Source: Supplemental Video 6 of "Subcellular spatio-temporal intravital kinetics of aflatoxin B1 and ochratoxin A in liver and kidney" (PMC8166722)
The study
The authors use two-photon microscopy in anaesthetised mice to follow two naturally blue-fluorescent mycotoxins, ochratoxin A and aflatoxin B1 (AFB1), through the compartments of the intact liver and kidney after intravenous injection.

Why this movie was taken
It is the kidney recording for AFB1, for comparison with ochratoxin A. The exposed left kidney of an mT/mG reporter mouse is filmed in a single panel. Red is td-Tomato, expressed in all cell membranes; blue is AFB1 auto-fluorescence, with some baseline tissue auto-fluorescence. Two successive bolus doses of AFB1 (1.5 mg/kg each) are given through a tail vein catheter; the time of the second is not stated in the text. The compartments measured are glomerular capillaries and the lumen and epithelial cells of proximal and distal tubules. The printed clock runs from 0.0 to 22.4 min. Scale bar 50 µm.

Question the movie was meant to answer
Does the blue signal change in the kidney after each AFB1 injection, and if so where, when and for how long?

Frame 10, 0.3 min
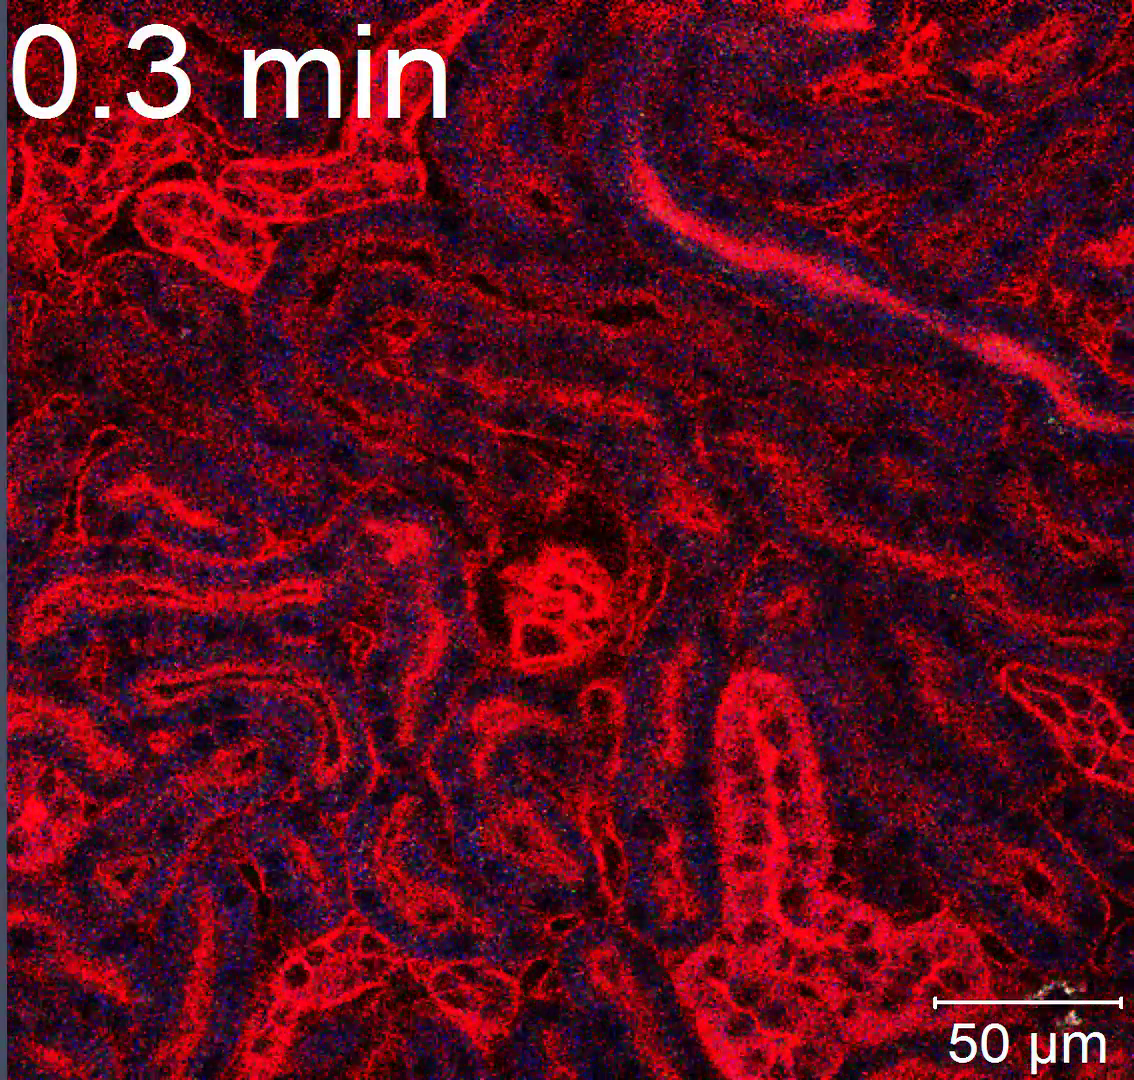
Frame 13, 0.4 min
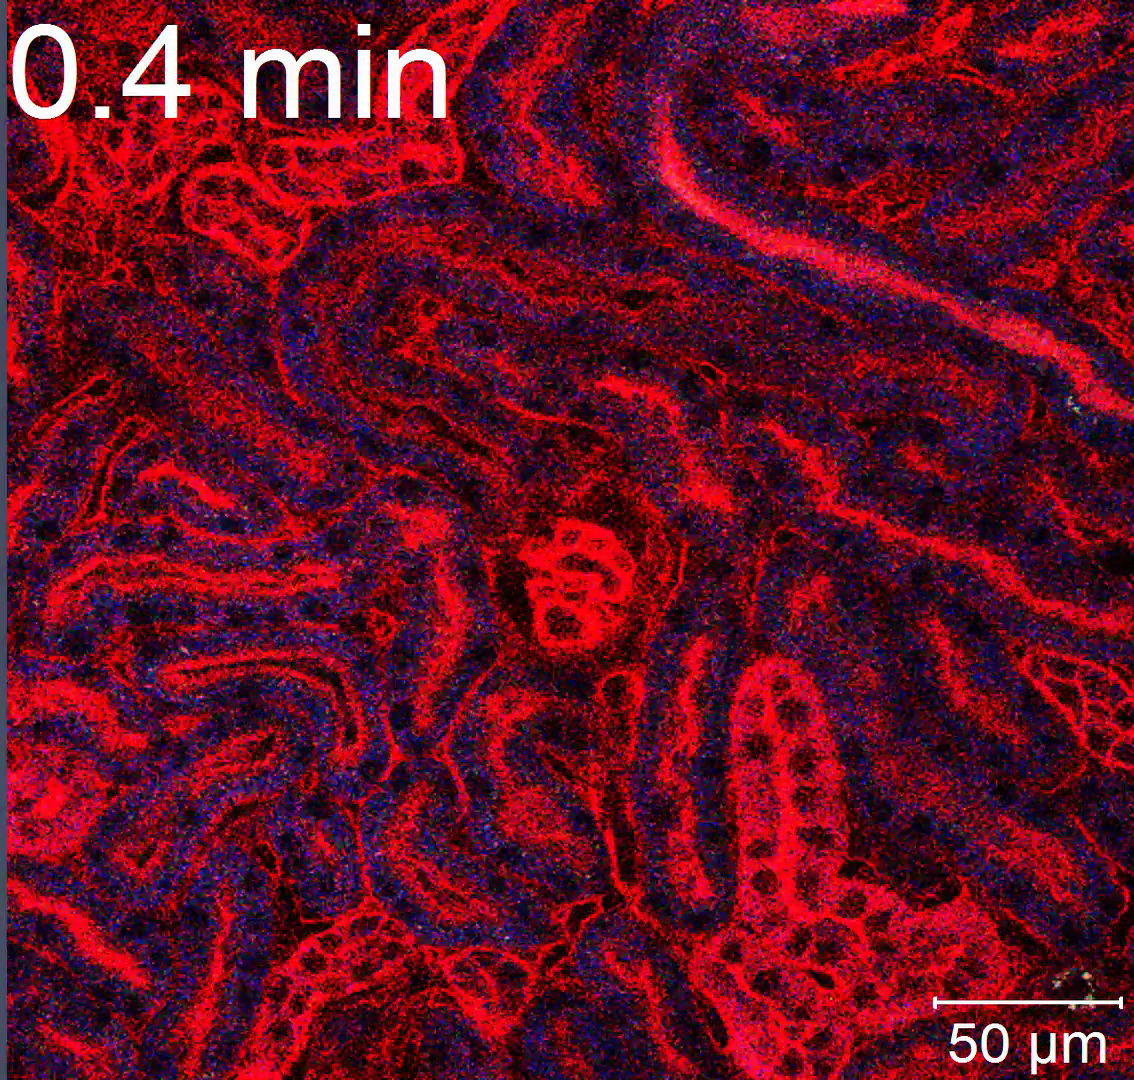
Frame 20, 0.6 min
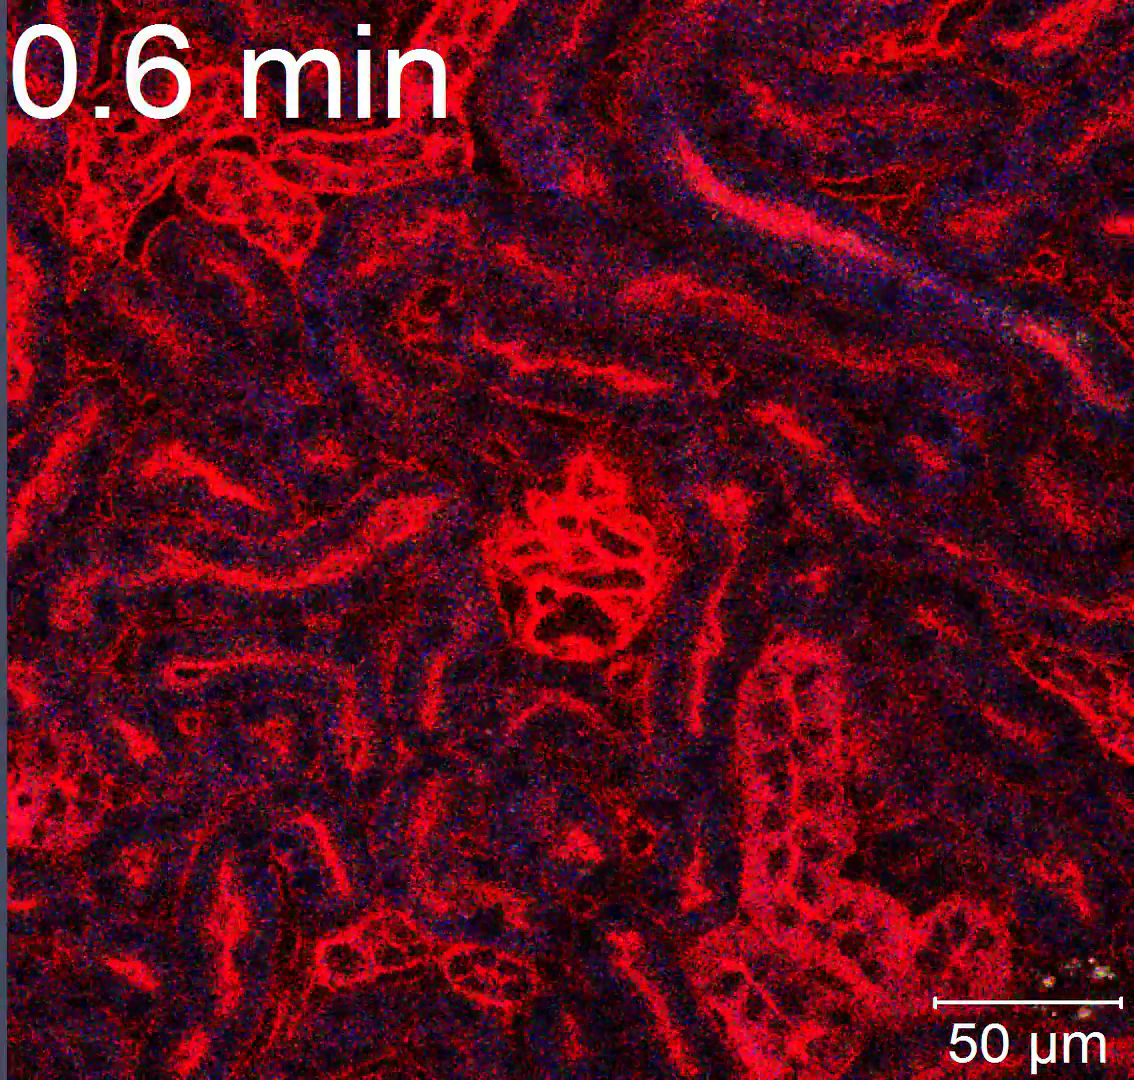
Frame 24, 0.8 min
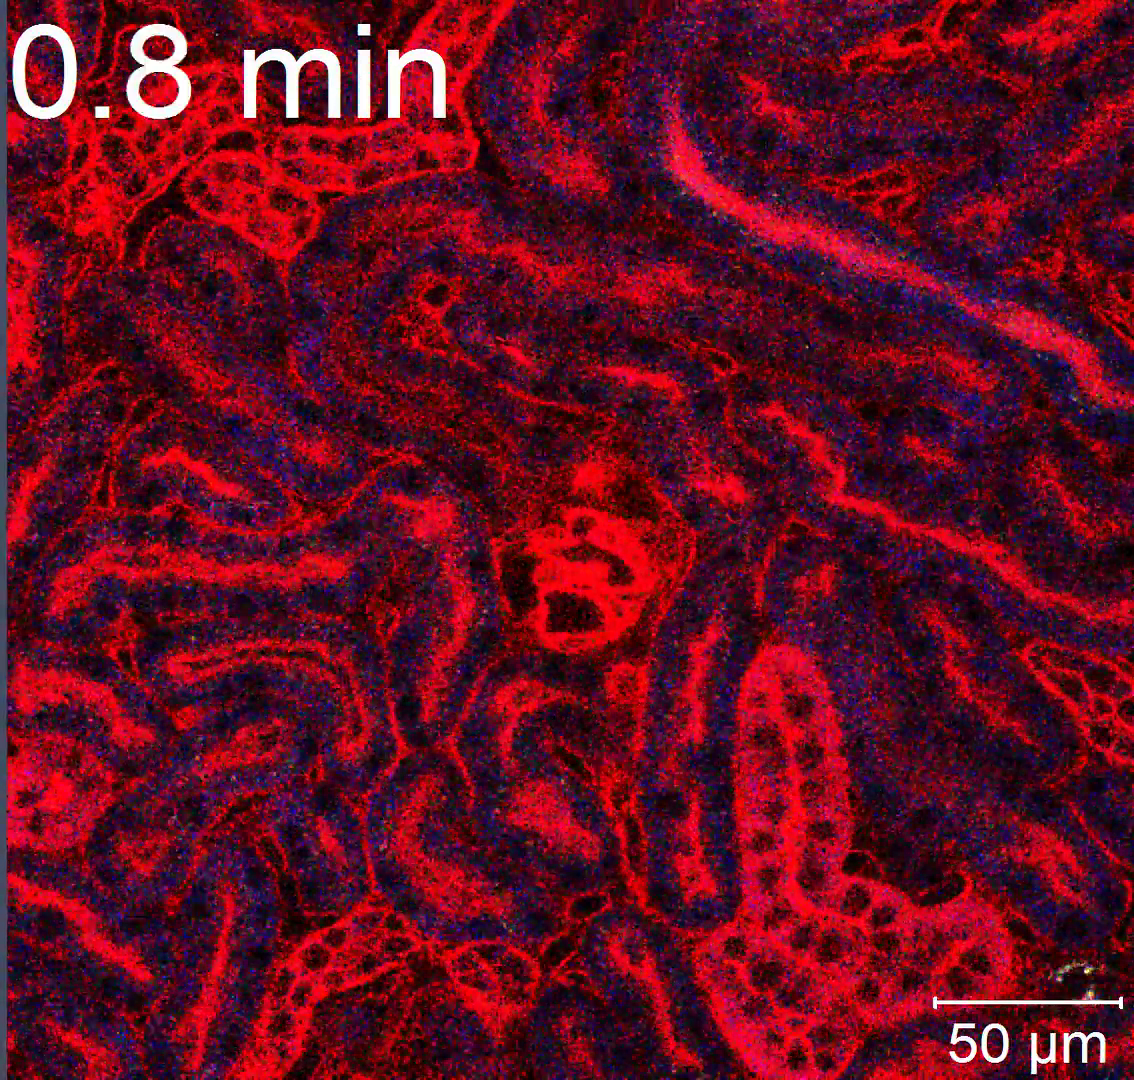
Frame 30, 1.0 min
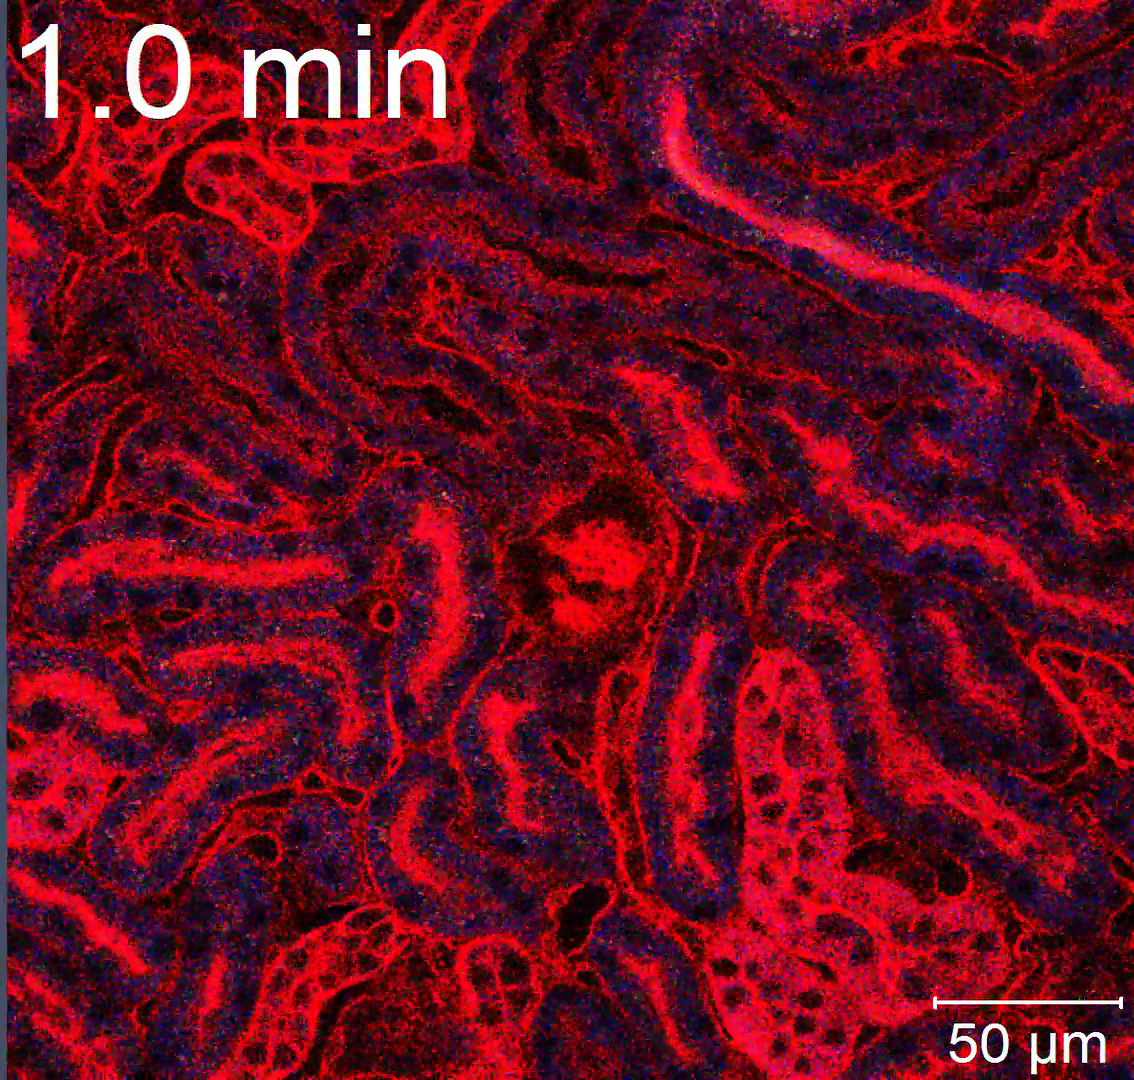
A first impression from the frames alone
The epithelial blue gain coincides with the filtration stop, so part of it may be NAD(P)H and not AFB1. Seen: cell-body blue signal rises as lumens close and is gone within about two minutes the first time and about one minute the second, with no visible cellular residue between doses. Established: NAD(P)H is blue-fluorescent, abundant in mitochondria-rich proximal cells, and rises when oxygen supply falls. Inference: the apparent toxin pulse could be AFB1 uptake, a metabolic signal of brief ischaemia, or both. If partly metabolic, the movie also records a reversible renal energy crisis.

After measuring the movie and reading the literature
Kidney blue flash only loosely tracks tubule closure
In one mouse, both aflatoxin injections were followed within seconds by closure of kidney tubules and then by a blue glow that partly faded before many tubules reopened, and the movie cannot tell whether some of that glow came from the cells' own fuel molecules and not from the toxin.

The tests that would decide this, a vehicle-only bolus, a clamp without toxin, or lifetime imaging, do not exist in these files. The chemical source of the blue is therefore untested.

What is seen, in one mouse and at 2 of 2 doses, is this. Tubule lumens close within seconds of the bolus, and the walls then turn bluer: from 30 to about 50, and from 26 to 45 display units. Lumen area halves two to three frames, roughly 4-6 s, before blue reaches half its rise. That order suits a metabolic response to stopped flow, but also delayed arrival of toxin.

Blue and closure are only loosely linked. The focal plane moves during the episodes, so I compared four partly focus-matched early and late frames. Whole-field gain fell to 46-70% in 3 of 4 pairs and rose to 115% in one. The left field fell in 4 of 4, the top in 3 of 4, the right in only 1 of 4. A lasting oxygen shortage should hold NAD(P)H up (inference), though blood flow may have returned before the lumens reopened. Left peaks before right in 2 of 2 doses, as a travelling toxin pulse would, but the second difference is only 3% and focus could contribute. Part of the gain is probably optical: blue follows red drift closely in the quiet period (r=0.97), and extrapolating that slope covers roughly half or more of the late gain in three of four windows.

Some measurements favour the metabolic reading. Blue steps down as lumens reopen in dose 2. In dose 1 the gain is shared between nucleus and cytoplasm like resting autofluorescence or less; in dose 2 it is more nuclear. Known toxin signals do not settle this: AFB1 enters liver nuclei readily and OTA largely spares kidney nuclei. Tubules that stay closed at 18-22 min become bluer, but so do an open tubule and the right field. AFB1 trapped by stopped flow would explain the reopening step equally well.

The OTA kidney movie shows no visible closure. Its vehicle differs, so toxin, DMSO, injection movement and the individual mouse cannot be separated.

Fig. 6 assigns the blue to AFB1; the text mentions neither closure nor NADH. The nearest other paper opened reports narrowing and autofluorescence change after renal ischaemia, not after a toxin bolus.

I judge AFB1 the larger part of the early pulse (60%) and a material NAD(P)H share possible but unproven (25%). The practical caution is that Fig. 6 has no described vehicle-only control and its 'lumen' values coincide with largely closed lumens.

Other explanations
(a) NAD(P)H rise in brief ischaemia: a material share about 25%, main source about 10%. For: closure leads in 2 of 2 doses; in dose 1 nuclear/cytoplasmic gain equals or falls below that of resting autofluorescence in 3 of 3 windows (background-corrected 0.46, 0.41, 0.32 v 0.46); step down at reopening; in 1 of 4 pairs gain did not fade; lower-left tubules that stay closed at 18-22 min become bluer with no known new dose (left field 30 to 37). Against: in dose 2 the gain is more nuclear in 3 of 3 windows (0.64, 0.60, 0.55 v 0.45; the last interval 0.41-0.68 includes it); gain faded in 3 of 4 pairs; the late rise is not closure-specific, since the right field (22 to 27) and tubule V2, whose lumen had reopened (18 to 23), also rise while top stays 21-22. No perfusion marker shows ischaemia.
(b) Focus, scatter and packing alone: about 20% as main cause. Shown to contribute. Against: blue doubles in the top loop while red rises about half (67 to 102); at frame 13 whole-field red rises about 14% and blue about 50%.
(c) AFB1 trapped by stopped flow: about 35% as a contributor; explains blue closed lumens and the step at reopening.
(d) Nuclear exclusion does not decide: OTA, a known toxin signal, gives 0.13-0.47 in kidney; AFB1 in liver about 1.0 early in 101 nuclei.

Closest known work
Nearest: PMC8166722 (source, opened): same movie and blue pulses, all assigned to AFB1. Left as new: the closure, its lead of a few seconds, and the caution that the blue is not proven to be toxin alone.
PMC8050301 (opened by passages): rat kidney, severe ischaemia-reperfusion; lumens narrowed within 10 min of reperfusion and tubule autofluorescence varied more. Same: narrowing with autofluorescence change. Differs: clamp injury, slower, no toxin.
PMC9525345 (opened by passages): same group, OTA in kidney; transient lumen and cell signal in wild type, no metabolic reading in the passages returned.
PMC10733979 (opened by passages): review of NAD(P)H imaging including hypoxia; not renal.
PMC8988037 (opened by passages): proximal tubules identified by endogenous autofluorescence.
That NAD(P)H rises when renal oxygen falls is established knowledge; ten searches returned no primary kidney paper to cite.

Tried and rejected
Nucleus-to-cytoplasm gain as a fingerprint: doses disagree and the OTA control shows that a true toxin can spare nuclei. Mean field blue as cell signal: mixed with lumen area and focus. Dip at frames 18-22 as a gap between two uptake phases: rejected, the focal plane changes there. Late change map without registration: streaked by drift. Late local rise as a closure-specific signal: rejected, because an open tubule and the right field rise as well. Dark-red area in the OTA movie: low sensitivity (0.8-1.6% over most sampled frames, 2.8% at the end), so absence of closure rests mainly on viewing; the same measure sees closure in the AFB1 movie after dose 1 (2.8 to 1.0%). Corrected from the first draft: left-field retention is 40-69% over four pairs, not 40-63%; top field does not peak early in dose 1.

